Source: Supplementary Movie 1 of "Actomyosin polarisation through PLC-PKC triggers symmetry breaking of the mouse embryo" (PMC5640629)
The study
The authors use inhibitors, injected mRNAs and light-controlled proteins in cultured preimplantation mouse embryos to ask how cells acquire polarity around the 8-cell stage, and whether phospholipase C (PLC) and protein kinase C signalling play a part.

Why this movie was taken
It is the vehicle control (labelled "DMSO Control") for embryos given the PLC inhibitor U73122. The embryo is cultured with DMSO, the solvent, and no inhibitor. It is a single greyscale panel that looks like transmitted light; no fluorescent marker is described for this movie. Filming runs from the 4-8 cell stage to the 8-16 cell stage. The caption gives 25 min per frame (the general methods say 20 min for live imaging); the file has 67 frames, so roughly 27 h if each frame is one time point. No clock is printed. Scale bar 15 µm.

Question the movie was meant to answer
How do the shape of the embryo, the contacts between its cells and the cell divisions change over this period without the inhibitor?

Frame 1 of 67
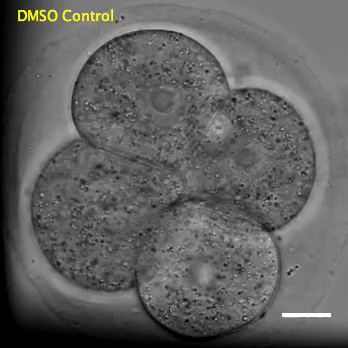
This mouse embryo is at the 4-cell stage, before compaction: four large, rounded blastomeres sit inside the zona pellucida, the faint shell around them. Each bulges outward and meets its neighbours at a steep angle, leaving deep clefts, although the cells already adhere along broad faces such as the straight boundary between the upper and left cells. At least the upper cell is in interphase, since a round body, probably a nucleolus, lies in a smooth, granule-free nucleus. The granules are probably organelles and lipid droplets.

In mouse embryos generally, these cells divide to eight without growing. During the 8-cell stage, E-cadherin adhesion and cortical actomyosin tension flatten the cells together (compaction), and each cell builds an outward-facing apical domain containing Par proteins and aPKC. Later divisions use that asymmetry to begin separating outer trophectoderm from inner cells.

The study asks whether PLC helps trigger polarity. PLC cleaves the membrane lipid PIP2 into IP3 and diacylglycerol, which activates conventional and novel PKCs. With only solvent present, this embryo should show the normal timetable of division and compaction. Without markers, the movie can reveal cell shape, contacts and cleavage, but not apical polarity itself.

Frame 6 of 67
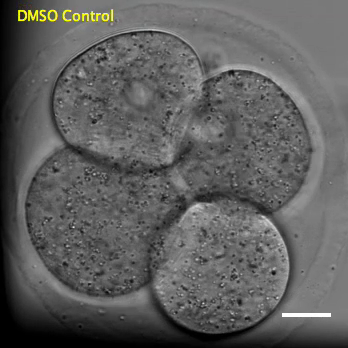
The embryo remains at four cells over these roughly two hours, with no cleavage furrow and no compaction. Each blastomere still bulges outward and the clefts stay deep, so cortical tension at the free surfaces still appears to outweigh the spreading of cell contacts.

The cells do shift and deform inside the zona. The upper blastomere flattens along its outer side and forms a blunt corner toward the embryo's centre, while its right-hand neighbour moves outward along it. Their contact persists, suggesting adhesion that holds the cells together but still lets them adjust; pressure from the zona may contribute to the flattening.

The upper cell keeps a visible nucleus and probable nucleolus, so it is still in interphase. Those bodies fade in the right and lower cells from about frame 4. Nuclear envelope breakdown before mitosis is possible, but the boundaries also change from thin lines to broad, oblique bands, so cell tilt or a focus shift could explain it. A furrow would settle the question.

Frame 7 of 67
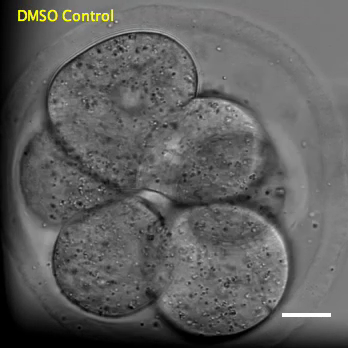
The embryo has begun its third round of cleavage, and not all at once. The left blastomere has split in two within this single interval of about 25 minutes: one daughter lies partly beneath the upper cell, the other is rounded beside the lower cell. The right blastomere has probably divided too, along a tilted axis, because a smaller round cell now overlaps a second, out-of-focus one on its outer side. This supports envelope breakdown as the reason its nucleus faded.

The upper cell keeps its pale nuclear body and the lower cell its full size, so neither has divided, giving about six cells. Such asynchrony is normal in mouse embryos.

The furrows themselves fell between frames; an actomyosin ring presumably closed them. Each daughter is visibly smaller than its mother, as expected for cleavage without growth. The new cells are rounded, with deep clefts and a small central gap, so division has rearranged the contacts but compaction has not begun.

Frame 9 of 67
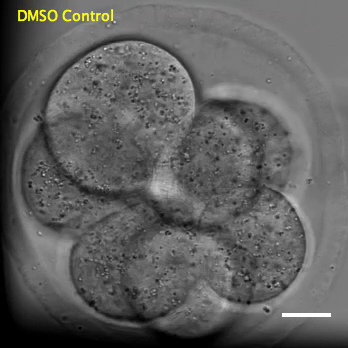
The third cleavage has reached a third blastomere: the lower cell divided between frames 7 and 8, within about 25 minutes. One daughter is now a smaller round cell against the right-hand pair, and the other seems to lie deeper, showing as an out-of-focus bulge on the embryo's outer edge. The right-hand pair is also clearer, with a second, granule-filled cell behind the first, which supports the division inferred earlier. Overlap makes counting uncertain, but seven cells is the best estimate.

The upper blastomere is the one still undivided. It has pulled in its flattened side and inner corner to become nearly spherical. Rounding can mark mitotic entry, when cortical actomyosin tension rises, but a faint nuclear body is still visible here, so there is no sign that the nuclear envelope has broken down. Release from crowding as its neighbours divide and shrink is the simpler explanation: with less contact holding it flat, ordinary cortical tension would round it up. As it rounds, its contact with the right-hand cells shortens and the central gap widens. The embryo is therefore loosening, not compacting, as it divides.

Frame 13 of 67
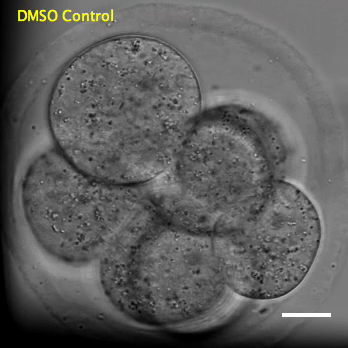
The newly divided cells are settling back onto their neighbours over these roughly 100 minutes, while the upper blastomere still has not divided, so the best count remains seven. The left cell spreads out from beneath the upper one. Its border with its probable sister below changes from a curved edge to a straighter, fainter oblique band, and a short straight boundary also appears beside the lower right-hand cell. Relaxation of the mitotic cortex probably lets adhesion, largely through E-cadherin, widen these contacts; tilt or overlap could add to the effect. Free surfaces still bulge and the clefts stay deep, so this is recovery after division rather than compaction.

The upper cell stays nearly spherical, about 46 µm across, and remains in interphase for most of this interval: a nuclear body persists through frame 12, when two small round bodies, probably nucleoli, lie in a granule-poor area. By frame 13 they are gone, as expected if the nuclear envelope has just broken down for mitosis, although its sharper outline shows that focus has shifted too.

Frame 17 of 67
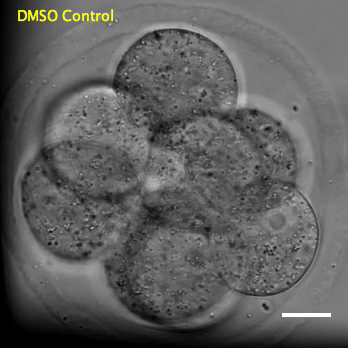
The last 4-cell blastomere has now divided, so the embryo reaches the 8-cell stage, with overlap making the count a best estimate. The upper cell was still a single sphere at frame 15, with a smooth, granule-poor patch near its middle, probably where the spindle excluded organelles. By frame 16 it was two smaller cells, one at the top and one overlapping the left cell. This supports envelope breakdown around frame 13, giving a mitosis of roughly an hour. It divided nearly four hours after the first blastomere.

By frame 17 a thin curved boundary separates these sisters, but both still bulge and a sharp cleft divides them. Meanwhile, the lower right-hand cell, born around frame 8, shows a clear nucleus with a probable nucleolus, so it is in interphase. Its sharp outline and the other cells' rounded surfaces show that compaction has not begun. Reaching eight cells is therefore not enough on its own to flatten the embryo at once; adhesion and cortical tension probably still have to change during this cell cycle.

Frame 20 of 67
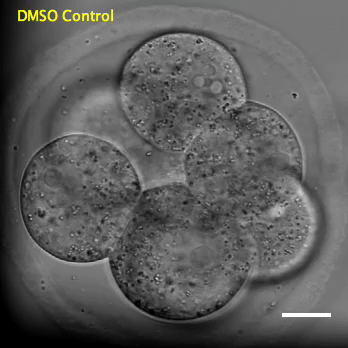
The embryo holds at a best estimate of eight cells, now apparently in interphase and still uncompacted. Through frame 19 the cells barely move, except that the top cell's lower edge comes to overlap its sister more. They have tilted or settled over each other after division.

The sharper change at frame 20 is mainly a jump in focal plane, so the central space is not evidence that contacts have broken: the top cell's sister still lies across it as a blur. This plane shows a nucleus with a probable nucleolus in the left and bottom cells, so their envelopes have re-formed since division. The three small smooth bodies in the top cell are uncertain; they could be nucleoli re-forming after its recent mitosis, or vacuoles.

Free surfaces stay strongly curved and cells meet in sharp notches. About 100 minutes after the last division, cortical tension probably still keeps the cells round, with adhesion limited to local faces.

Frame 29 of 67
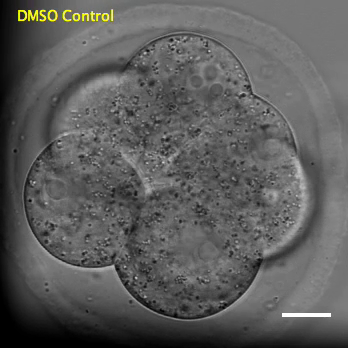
The embryo has begun compacting: its eight cells, with no division seen, are spreading over one another and closing the central space. Through frame 23 the top cell is still nearly round. From about frame 25 it flattens onto its right-hand neighbour, their notch becomes shallow, and the boundary between them fades. The lower cell and the outer right-hand cell then follow, opening their notch to a wider angle. The left cell lags, still bulging beside a clear cleft: the angle at its notch with the lower cell is only about 75°, little changed from about 70° at frame 20.

Nuclei persist in the left and lower cells, so this is interphase remodelling, starting roughly 3 to 4 hours after the last division. Other wild-type mouse embryos start from similarly sharp contacts, averaging about 87°, and loss of myosin IIA weakens their compaction (PMC8096435), so rising actomyosin tension at the free surfaces, with lower tension at E-cadherin contacts, is the likely drive here. Overlap and focus soften some boundaries, but the changing outer angles support real contact growth. The top cell's three round bodies are clear at frame 20, mostly out of view at frames 25–28, and back at frame 29 in the same smooth area, so focus decides how many are seen. Their persistence makes nucleoli more likely, though vacuoles remain possible. Apical polarity cannot be judged here.

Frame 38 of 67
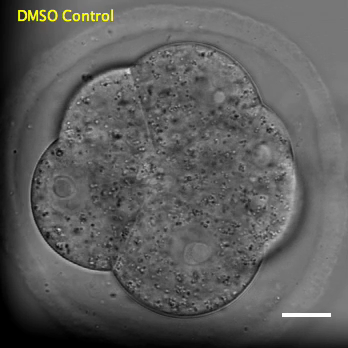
Compaction has spread to the whole embryo, still at a best estimate of eight cells with no division seen. The left cell, which lagged before, now joins in: the central space shrinks through frame 33 and is largely closed by frame 35. By frames 37 to 38 thin, nearly straight boundaries run between the top cell and its sister and between the left and lower cells. Part of their sharpness is focus, but the outer notches also widen: the angle between the left and lower cells opens from about 75–80° to about 100°. The embryo's outline draws in, as expected if surface tension pulls cells onto broader contacts. Compaction is incomplete, since every cell still bulges and this notch is well short of the roughly 147° average that wild-type mouse embryos reach by the end of the 8-cell stage (PMC8096435).

Nuclei persist in the left and lower cells, so this remains interphase remodelling, about nine hours after the last division. The top cell's three round bodies give way to two, come back as three around frame 36, and fall to one clear body at frame 38. Numbers that rise and fall like this fit bodies moving in and out of focus better than steady nucleolar fusion, so their number and identity stay open.

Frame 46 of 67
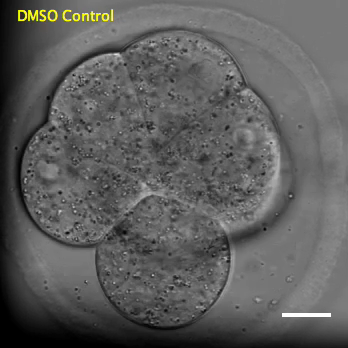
The first 8-cell-stage blastomere is probably entering mitosis, and its rounding locally reverses compaction. Until then the embryo keeps compacting: the angle between the left and lower cells widens further, from about 100° to roughly 110–120° around frames 40 to 42, while the lower cell keeps a clear nucleus and probable nucleolus. By frame 45 the nucleolus is lost and only a diffuse pale area remains, as expected around envelope breakdown. By frame 46 the cell is nearly spherical and bulges out of the group, its broad contacts shrunk and both flanking notches reopened. Mitotic actomyosin tension probably outcompetes adhesion within about 25 minutes, although focus shifts as well. Such bulging is usual when compacted 8-cell mouse blastomeres divide (PMC2781390). The cell is about 41 µm across, full-sized for this stage, with no furrow, so the best count remains eight.

The other cells stay broadly attached, and nuclei remain in the left and right cells, so compaction is lost in the rounding cell alone and divisions will again be staggered. Whether this cell was born around frame 7 or frame 8, its interphase lasted about 15 hours. The top cell's round bodies now lie within a nuclear outline at frame 43, which favours nucleoli over vacuoles.

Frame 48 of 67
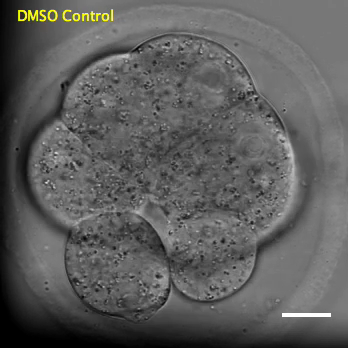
The embryo has begun its fourth cleavage: the rounded lower cell divides between frames 47 and 48, within about 25 minutes, confirming that its rounding was mitotic and bringing the best count to nine. It was still one sphere at frame 47, with a streaky, granule-poor band across its middle, possibly the spindle region. With its nucleus lost around frame 45, mitosis took roughly an hour, similar to the upper blastomere's earlier division.

The daughters lie side by side along the embryo's surface, and each keeps a broad free face. The cleavage plane therefore ran roughly from outside to inside, so both cells probably inherit some outer, potentially apical cortex; no marker shows that here. Both remain round, and a small gap separates their inner ends, so they have not yet re-formed broad contacts.

The right and top cells keep nuclei with probable nucleoli, and the rest of the embryo stays compacted. The left cell's nuclear body disappears, but its edge also blurs, so focus may explain this rather than mitotic entry.

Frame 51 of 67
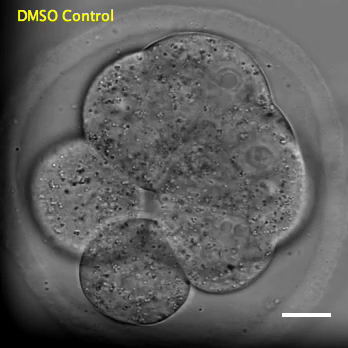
The left cell is probably entering mitosis, while the daughters from the previous division return to interphase at different rates. The left cell's nuclear body stays absent and its granules spread through the former nuclear region. Through frames 50 to 51 its free surface becomes more nearly circular, and the notch with its upper neighbour deepens as their contact shortens. This favours mitotic entry over focus alone for the nuclear loss noted at frame 48, although its edge is still blurred. No furrow is visible, so the best count remains nine.

The lower right-hand daughter spreads onto the right cell, making their outer notch shallower. Two round bodies, clear by frame 50, are probably nucleoli in a re-formed nucleus, within about 50 minutes of division. Its sister stays rounder, though their shared boundary lengthens and straightens. The inner gap narrows, then reopens at frame 51, probably as the left cell pulls back. The top and right cells keep nuclei and broad contacts.

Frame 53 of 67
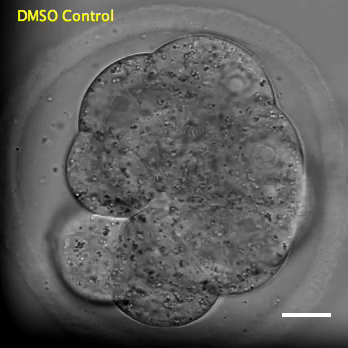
The left cell completes its division, confirming that its rounding was mitotic and bringing the best count to ten. At frame 52 it is caught in cytokinesis: its free surface folds inward at a furrow, presumably drawn in by a contractile actomyosin ring. By frame 53 two smaller cells are separated by a sharp boundary, so cleavage took no more than about 50 minutes from the unfurrowed cell. One daughter tucks against the upper-left cell, while the other lies at a different depth beside the bottom daughter of the earlier division. Both keep a free surface, so this division too has not visibly placed a cell inside.

The inner gap shrinks to a small triangle as the bottom daughter shifts inward and overlaps its sister more. That sister's outer notch with the right cell nearly disappears, suggesting renewed contact spreading, though focus contributes. Nuclei in the top, right and upper-left cells show that these remain in interphase, so the fourth cleavage is still staggered.

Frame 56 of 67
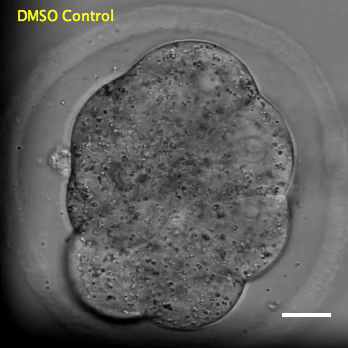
The embryo pauses between divisions and rebuilds contacts over these roughly 75 minutes, with the best count still at ten. The left cell's daughters settle quickly onto each other and onto their neighbours: the sharp bright boundary between them softens by frame 54, the inner gap is closed or covered by frame 55, and only a thin curved line marks the interface at frame 56. The upper daughter's notch with the upper-left cell almost vanishes, the firmest sign of renewed spreading. The outer notch between the two sisters stays distinct, so recovery is uneven and some of the fading inside the embryo is focus.

Where contacts do recover, they do so within about an hour, whereas the first compaction took several hours. One possible reason is that E-cadherin adhesion is already established and the mitotic cortex only has to relax; nothing in this movie reports either.

The right cell and the lower right daughter keep nuclei with probable nucleoli, with a clear notch between them. The upper-left cell's nuclear body is no longer visible, but without rounding this is not evidence of mitosis. The granular body appearing beside the embryo is less than about 10 µm across and is probably a polar body or fragment.

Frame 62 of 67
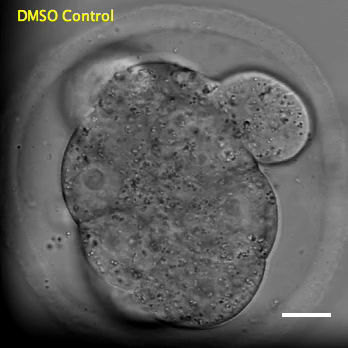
The fourth cleavage resumes after its pause: the right cell divides, bringing the best count to eleven. Its nucleolus fades by frame 57, and by frame 58 the cell rounds and its notches deepen. By frame 59 a smaller round daughter sits beside the top cell. At frame 60 the probable sister shows below it, with a smooth oval area that may be its re-forming nucleus, so rounding to cleavage again takes less than an hour. Meanwhile the bottom daughter of the earlier division shows a nucleus, confirming its return to interphase.

The top cell loses its clear nucleolus after frame 56, bulges from frame 58 and becomes a blurred, rounded dome by frame 61. The dome is then only about 28 µm across, against about 40 µm for the top cell at frame 57. That is the size of a 16-cell-stage blastomere, so the top cell may also have divided. Tilting out of focus could look similar and no furrow was caught, so I do not count it.

By frame 62 the whole embryo has probably turned, since the granular body beside it slips out of focus and different nuclei come into view. A round cell, probably the right cell's daughter, still protrudes between deep clefts, whereas the left and lower cells share a smooth outline. Tension and adhesion are therefore probably being balanced cell by cell, with compaction persisting around rounded cells.

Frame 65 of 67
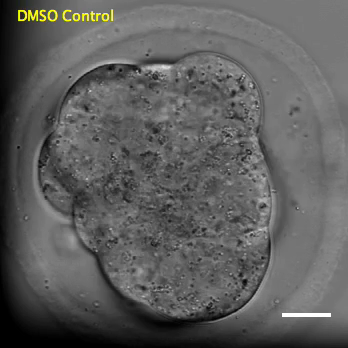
The embryo is recompacting in one place while another cell enters division. The round cell that protruded at frame 62 is drawn back into the group by frame 64. Its narrow neck becomes a broad base and its lower notch opens, so contact spreads within about 50 minutes. This fits a recent daughter whose mitotic cortex is relaxing, letting adhesion regain ground, although the embryo is still turning.

The left cell does the opposite. Its clear nucleolus is gone by frame 63, leaving a smooth, granule-poor area, and by frame 64 it bulges between deeper notches, as expected for envelope breakdown and mitotic rounding. At frame 65 a smaller outer lobe lies against a dark oblique boundary, with a separate curved edge just below it. The cell has probably divided, making about twelve, but tilt and overlap could also produce this view and no furrow was caught.

Nuclei with probable nucleoli in the right and lower-left cells at frame 63 show that neighbours were in interphase, so divisions remain staggered. Whether any cell is now fully internal cannot be judged.

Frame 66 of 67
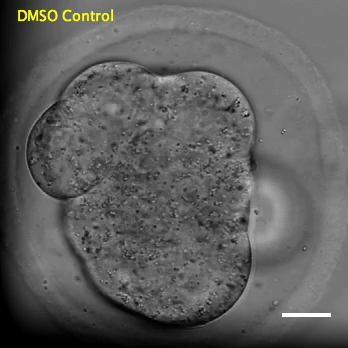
The left cell's probable division now has better support, because one complete rounded cell protrudes where frame 65 showed only a small lobe and a dark boundary. It is about 25–30 µm across, close to the size expected for a 16-cell-stage blastomere, whereas the bulge at frame 64 had the curvature of a full-sized cell about 40 µm across. A sister could lie out of the plane, but no furrow or nucleus is visible, so twelve remains only a best estimate. The oblique boundary is gone, so part of that earlier view was tilt.

The cell's lower edge curves inward from a deep cleft, while its upper side meets its neighbour at a shallower notch. Its cortex is probably still tense after mitosis, with adhesion recovering unevenly around it. Compaction holds along the smooth lower outline, but not everywhere: a blurred round body about 25–30 µm across now projects from the opposite flank. It is too large for the granular body seen earlier, which was under about 10 µm and lay on the other side. It is more likely a rounded blastomere above or below the plane, brought into view by turning or by rounding of its own; its stage cannot be read.

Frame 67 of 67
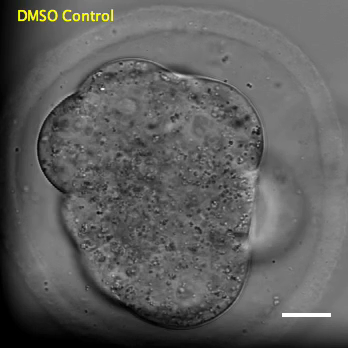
The embryo ends the movie recompacting on one side: the protruding left cell settles back onto its neighbours within about 25 minutes. Its lower edge, which curved inward from a deep cleft, no longer stands out, its free surface becomes a broader, shallower arc, and the notch between the two upper cells opens almost flat. A cell still in mitosis should stay round or furrow, so this favours a recent daughter whose cortical tension is falling while adhesion, probably through E-cadherin, regains contact. Small round bodies in this cell may be nucleoli re-forming, but slight turning or a focus shift could also reveal them and soften the cleft.

On the opposite flank the blurred round body still projects out of the plane, so at least one cell there is probably still rounded and compaction is not complete. The upper-right and bottom cells show nuclei with probable nucleoli, so they are in interphase. No furrow is visible, and about twelve cells remains the best estimate. Without inhibitor, then, this embryo compacts hours after reaching eight cells, loosens locally at each staggered division, and usually spreads back within about an hour. Polarity and inner-cell formation remain unseen here.

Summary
Mouse blastomeres divide without growing, while cortical tension rounds each cell and adhesion, largely through E-cadherin, holds neighbours together. At 25 min per frame, this embryo stays at four rounded cells for about 2 h. Its blastomeres then divide one after another from about 2.5 to 6.3 h, giving a best estimate of eight. The cells remain bulging at first. Compaction begins at about 10 h, and by 14–15 h contacts are broad and the central space is largely closed, though outer notches persist. At one clearly seen notch the contact angle opens from about 70° to about 100° by 15 h and roughly 110–120° by 17 h. From about 18.3 h cells lose nuclei, round up and divide singly. Each loosens locally, then usually spreads back within about an hour, probably as mitotic tension relaxes, though some notches stay open. At 27.5 h about twelve cells are estimated, perhaps one more. A blastomere-sized body still protrudes out of the focal plane, so compaction is incomplete at the end.

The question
The movie answers this partly. Without inhibitor, rounded cells with deep clefts (frames 1–20) form broad contacts and a smoother outline (frames 25–42). Divisions are staggered: frames 7, 8 and 16 for the third cleavage, then frames 48 and 53, probably 59 and, less surely, 61 and 65, for the fourth. Mitotic rounding reopens notches locally at frame 46, and much of the spreading is restored by frame 56. Bulging during this division is usual in mouse embryos (PMC2781390). In the companion movie of a U73122-treated embryo, cells still bulge between deep notches about 13 h after roughly the 8-cell stage, then still divide, so the control's contact growth is the informative difference. Each condition is one embryo here. Single-plane imaging, overlap and turning make counts and late contacts uncertain, and without markers apical polarity and inner-cell formation cannot be seen.

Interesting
1. The top cell, apparently among the last born (frame 16), flattens early (frame 25), while the left cell, probably born by frame 7, lags: its notch with the lower cell stays near 70–80° until about frame 32. Compaction may follow embryo-wide timing or local geometry rather than cell age. Confidence is low to moderate, since focus jumps weaken identity. Test: track labelled membranes and nuclei in three dimensions.

2. First compaction starts about 4 h after the last third-cleavage division and takes hours, yet some contacts recover within about 75 min after later divisions. Adhesion machinery may already be mature by then. Confidence is low to moderate for the difference, because the notch between one pair of sisters stays open, and low for the mechanism. Test: image E-cadherin and myosin, and measure cortical tension, through both periods.

3. The gap between the last third-cleavage division (frame 16) and the first fourth-cleavage division (frame 48) is about 13 h at the stated interval, against 7.0 ± 0.3 h in one set of wild-type mouse embryos (PMC8096435). Strain, culture or imaging could slow the cycle; even 20 min per frame would give about 11 h. Confidence is moderate for the difference, low for the cause. Test: time divisions with a nuclear marker and a recorded clock in several controls.

4. The 4-cell blastomeres look unequal, from about 43 µm (lower) to 46 µm (upper) and perhaps 50 µm (left, partly flattened). The 41 µm cell that rounds at frame 46 therefore need not come from unequal cleavage; half the left blastomere's volume would give about 40 µm. Confidence is low. Test: measure volumes of tracked sisters and compare their cycle lengths.

